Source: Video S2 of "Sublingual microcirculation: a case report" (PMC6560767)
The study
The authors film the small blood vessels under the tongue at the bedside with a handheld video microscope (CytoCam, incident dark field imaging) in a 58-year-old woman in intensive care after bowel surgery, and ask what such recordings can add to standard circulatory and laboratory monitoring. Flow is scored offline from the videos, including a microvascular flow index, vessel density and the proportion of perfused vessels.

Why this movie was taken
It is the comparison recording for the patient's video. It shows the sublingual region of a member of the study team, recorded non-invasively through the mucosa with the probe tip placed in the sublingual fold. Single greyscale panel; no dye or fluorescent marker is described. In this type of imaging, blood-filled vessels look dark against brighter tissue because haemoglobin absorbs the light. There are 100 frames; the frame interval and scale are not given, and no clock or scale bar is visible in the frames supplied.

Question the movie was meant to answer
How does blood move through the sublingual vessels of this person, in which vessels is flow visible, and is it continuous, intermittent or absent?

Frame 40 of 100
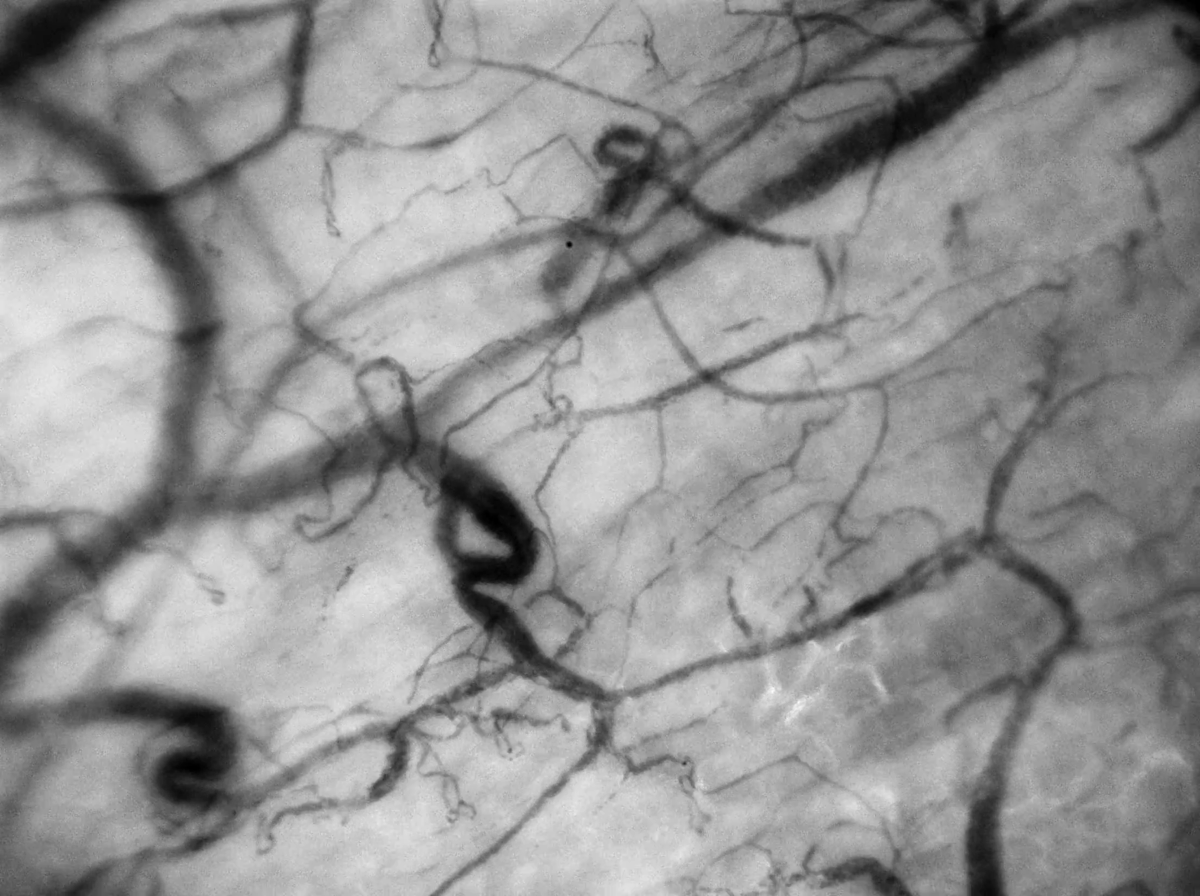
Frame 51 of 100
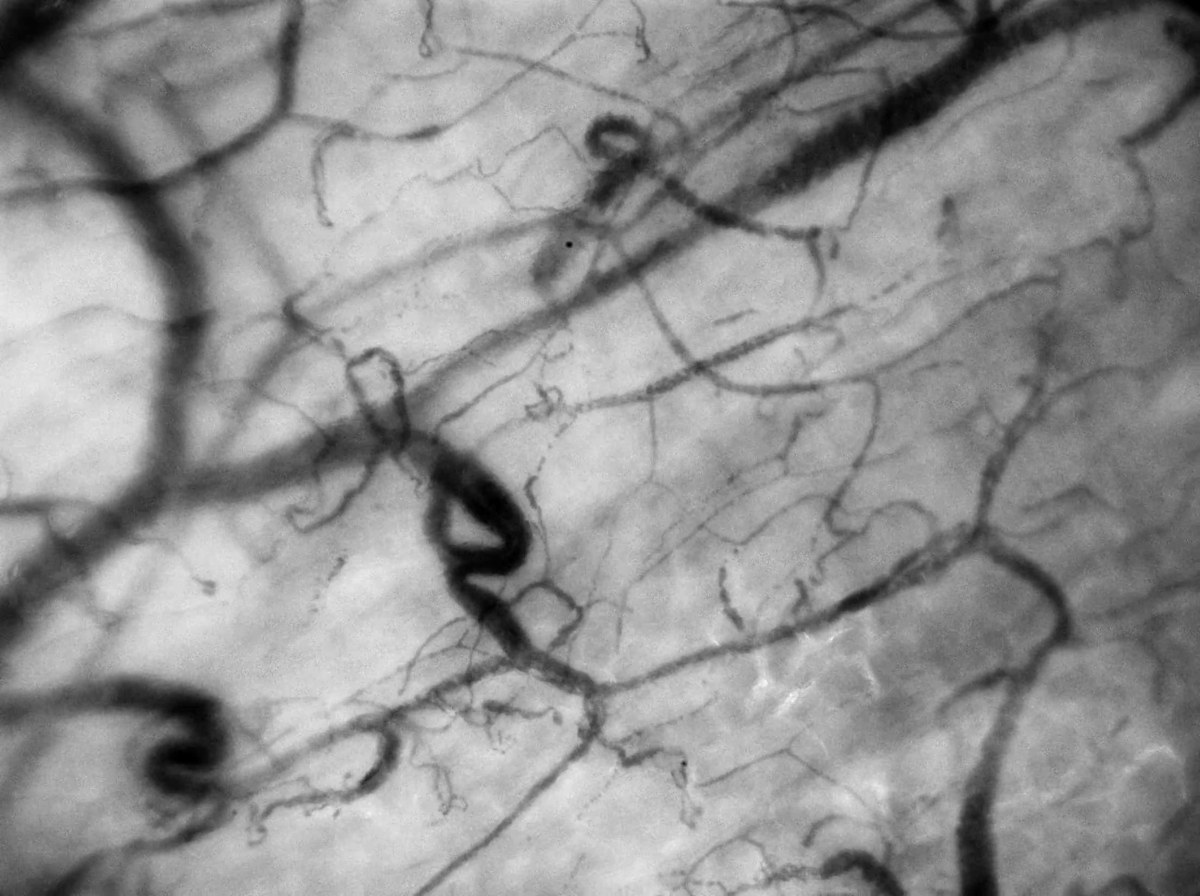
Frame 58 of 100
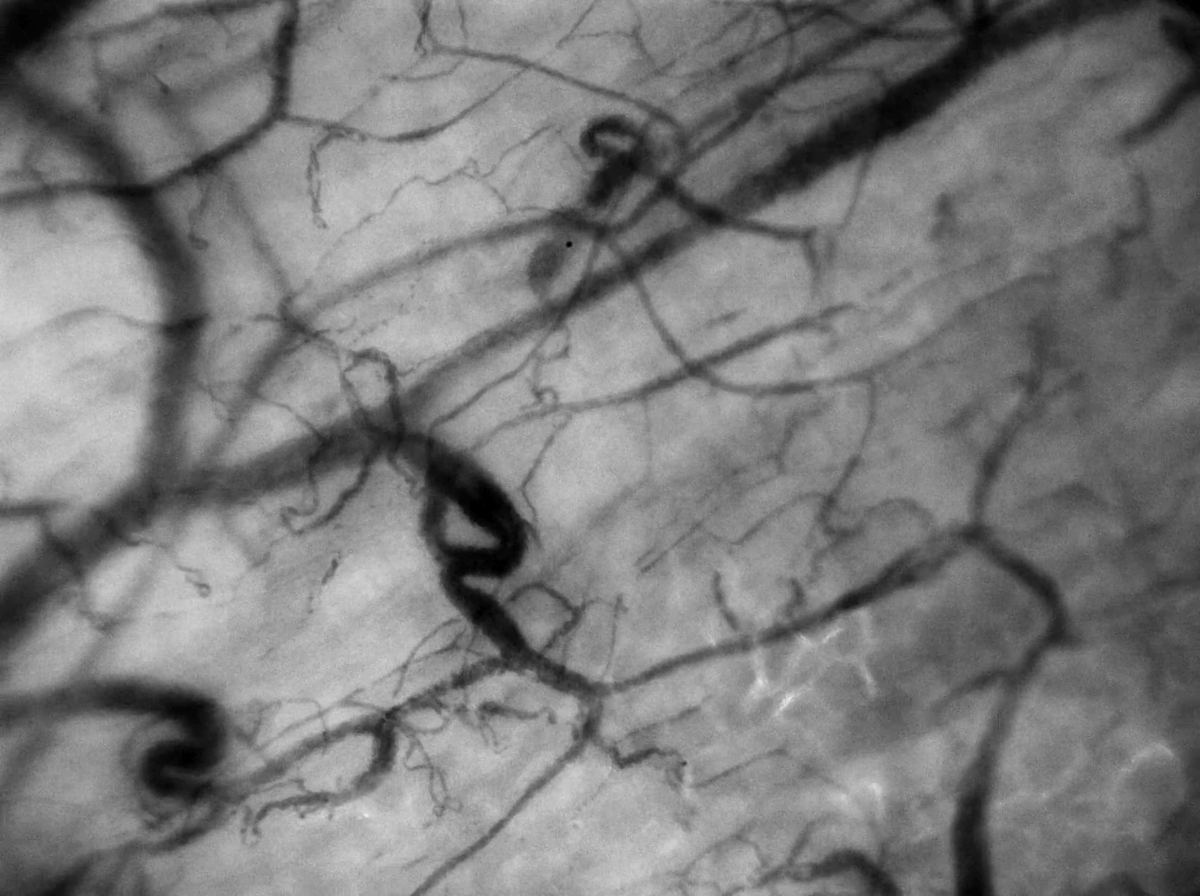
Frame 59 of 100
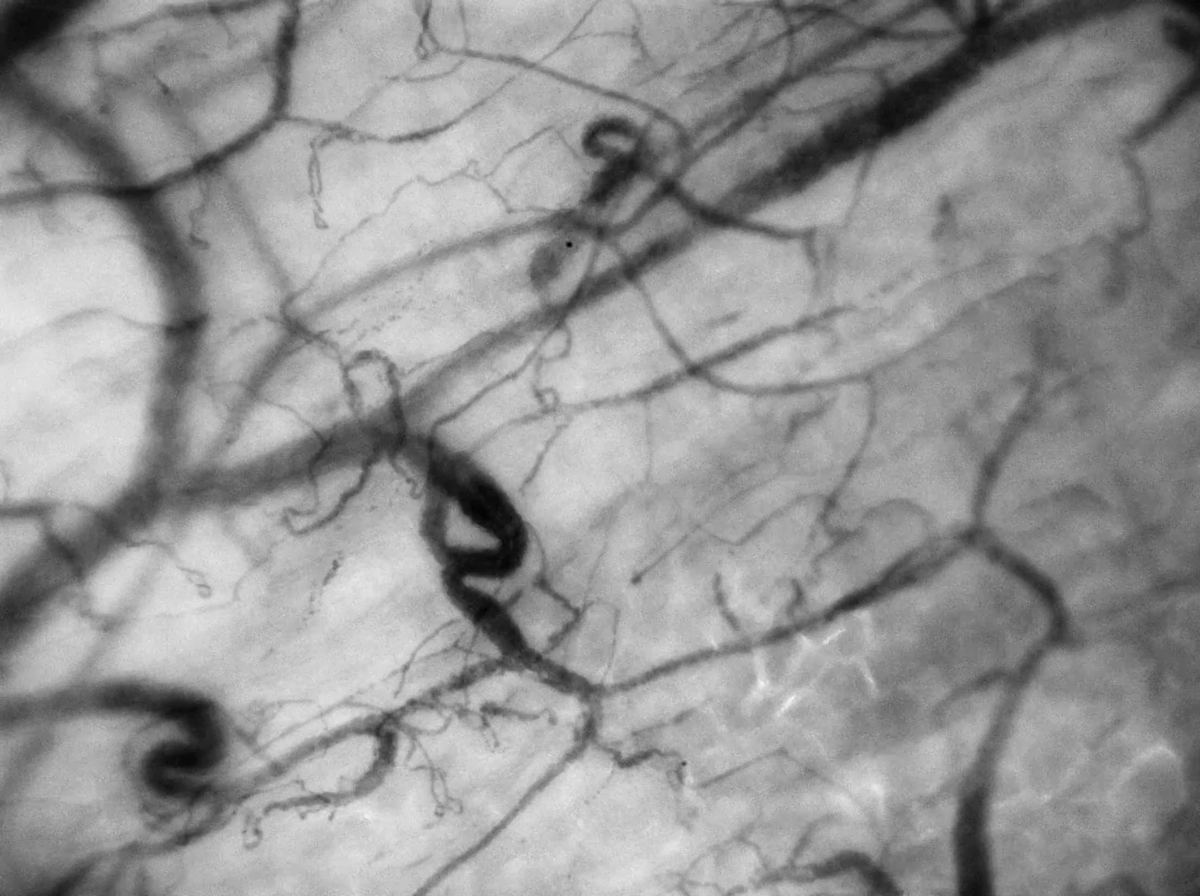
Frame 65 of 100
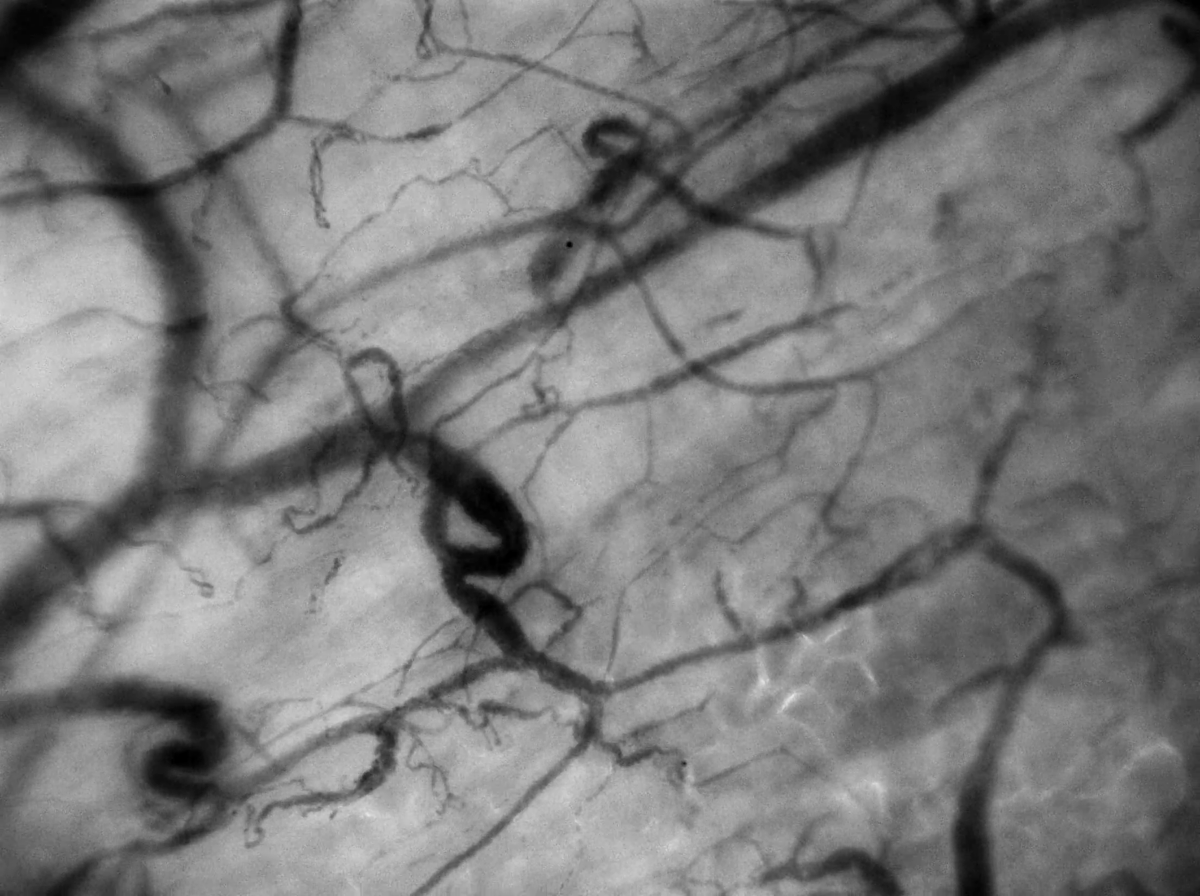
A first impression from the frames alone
A broad vessel creeps, stops and twice reverses while the capillaries around it keep their direction. Seen: the granular column moves back slightly (31-37), almost stops (50-53), speeds up (54-69), slows to near rest (79-87) and drifts backward by about a trunk width (88-100). Plasma gaps in the hook, small arch and hairpin loop keep their established directions. Known: reversal in larger venules is treated as a sign of probe pressure. Two details fit simple pressure less well: the slowing at 79-81 came before the strong probe slide, and the backward drift continued after sliding had nearly ended. Inference: the trunk may be a connecting venule between two drains, with so small a pressure difference that breathing, pulse or a slight load can set its direction without affecting capillary inflow.

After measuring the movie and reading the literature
A small vein under the tongue flows backwards
In a healthy volunteer's under-the-tongue video, blood in one broad vein creeps forward, stops, surges and twice runs backwards while the neighbouring vessels that could be tracked keep their direction, a pattern that standard scoring rules already list as a sign of the hand-held probe pressing on a soft vein.

One broad vein in the volunteer's movie does what the first reader saw. With tissue held still by registration, its grains creep toward the lower left, back up by about 8 pixels in frames 30-36, go forward, stop at 49-52, surge, slow to near rest, and run backwards by about 48 pixels from frame 87 to the end, slightly more than the vein's width. They move fastest mid-vessel and slowest at the walls in both directions, and tissue beside the vein stays put. This is blood flow, not camera drift. Five well-tracked neighbours never changed sign (for example 90 of 90 usable steps in venule H and 98 of 98 in the bottom vessel). The hairpin named by the reader could not be measured, and the nearly static granular stretch D2 gave mixed signs.

The cause is inferred. Force, ECG and breathing were not recorded, and contact was not varied. Two influences can be seen. First, H pulses every 21-22 frames, presumably the heart-beat; two of its three troughs match the trunk's first reversal and its stop, but only two of its four peaks produce a clear trunk peak. Second, tissue well away from the trunk is stretched along the trunk's direction during the surge and shortened during the long reversal, and that strain follows trunk velocity (r 0.78, best of 99 time shifts). It stayed shortened to the last frame. The reader's argument that the drift outlasted the slide is therefore not evidence against probe load.

Some measurements go against a simple pressure story. One slide preceded a forward surge and another a reversal; slide speed and overall scale predict little; the vein widened slightly instead of narrowing; and the small first reversal came with little movement. Strain along the axis was chosen after trying eight predictors. A natural bridge between two drains remains possible, but the vein leaves the field at one end and its grains are lost before the other.

The source paper does not mention reversal, though Fig. 3B, its only figure of this recording, colours this trunk as intermittent. A published quality table already names start-stop flow, reversal and changing flow in larger venules as pressure artefact, and other guides use large venules as the pressure gauge. The patient movie shows no clear equivalent (0 of 1). The finding is real, measured in one vein, and of a known kind. Its practical point is modest: the 'intact' comparison recording carries a recognised possible sign of probe pressure.

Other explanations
1. Connecting venule between two drains, reversing naturally without probe load (about 15%). For: tracked small vessels keep direction, and the smaller reversal follows a pulse trough with little tissue movement. Against: the upper end leaves the field and grains are lost before the fork, so two drains are not shown; axial tissue strain tracks the flow. Compatible with the main explanation, as load could tip such a vein.
2. Breathing, swallowing or tongue movement changing venous pressure and deforming tissue together (about 5%). Not testable without traces; if filmed at about 25 frames/s (inference) the movie lasts only about 4 s.
3. Image sliding or depth parallax mistaken for flow (under 2%). Against: cross-vessel profile and still tissue beside it.
4. Clot, valve or local block (under 2%): grains pass both ways.

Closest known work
Nearest: PMC4722634 (opened). Its microcirculation image quality table scores as unacceptable 'Obvious pressure artefacts associated with probe movement, and/or flow that starts and stops, reversal of flow. Poor or changing flow in larger venules'. Same phenomenon and vessel class. Left as new here: only a velocity trace of one case, with its relation to pulse and axial tissue strain.
PMC2915944 (opened): pressure artefact defined as stopped or slowed venular flow; 0.25 N induces it without a stabilizer. Reversal not mentioned in passages read.
PMC4748457 (opened): larger thin-walled venules are more pressure-sensitive and indicate pressure.
PMC10068634 (opened): large venules used to judge pressure artefact.
PMC4512989 (opened): pressure artefacts mainly reduce red cell velocity in larger venules.
Searches on venular reversal and pulse found nothing closer.

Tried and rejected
Velocity in the hairpin, left arc, lower-left trunk and stretch nearest the fork gave no reliable track. A possible slow-down in vein E was weak (median correlation 0.16) and not used. The A2 tracker in a check locked onto static texture; the A2 space-time plots show the same bends as the upper trunk. 'X' and 'Tb' in a check picked up trunk grain. Slide speed, slide along or across the axis, overall scale, its rate and transverse strain did not explain trunk velocity (|r| 0.23-0.45, none beyond about 1 in 12 shifts). My earlier use of overall scale as evidence of load is withdrawn; axial strain replaces it. No frame pair was identical.

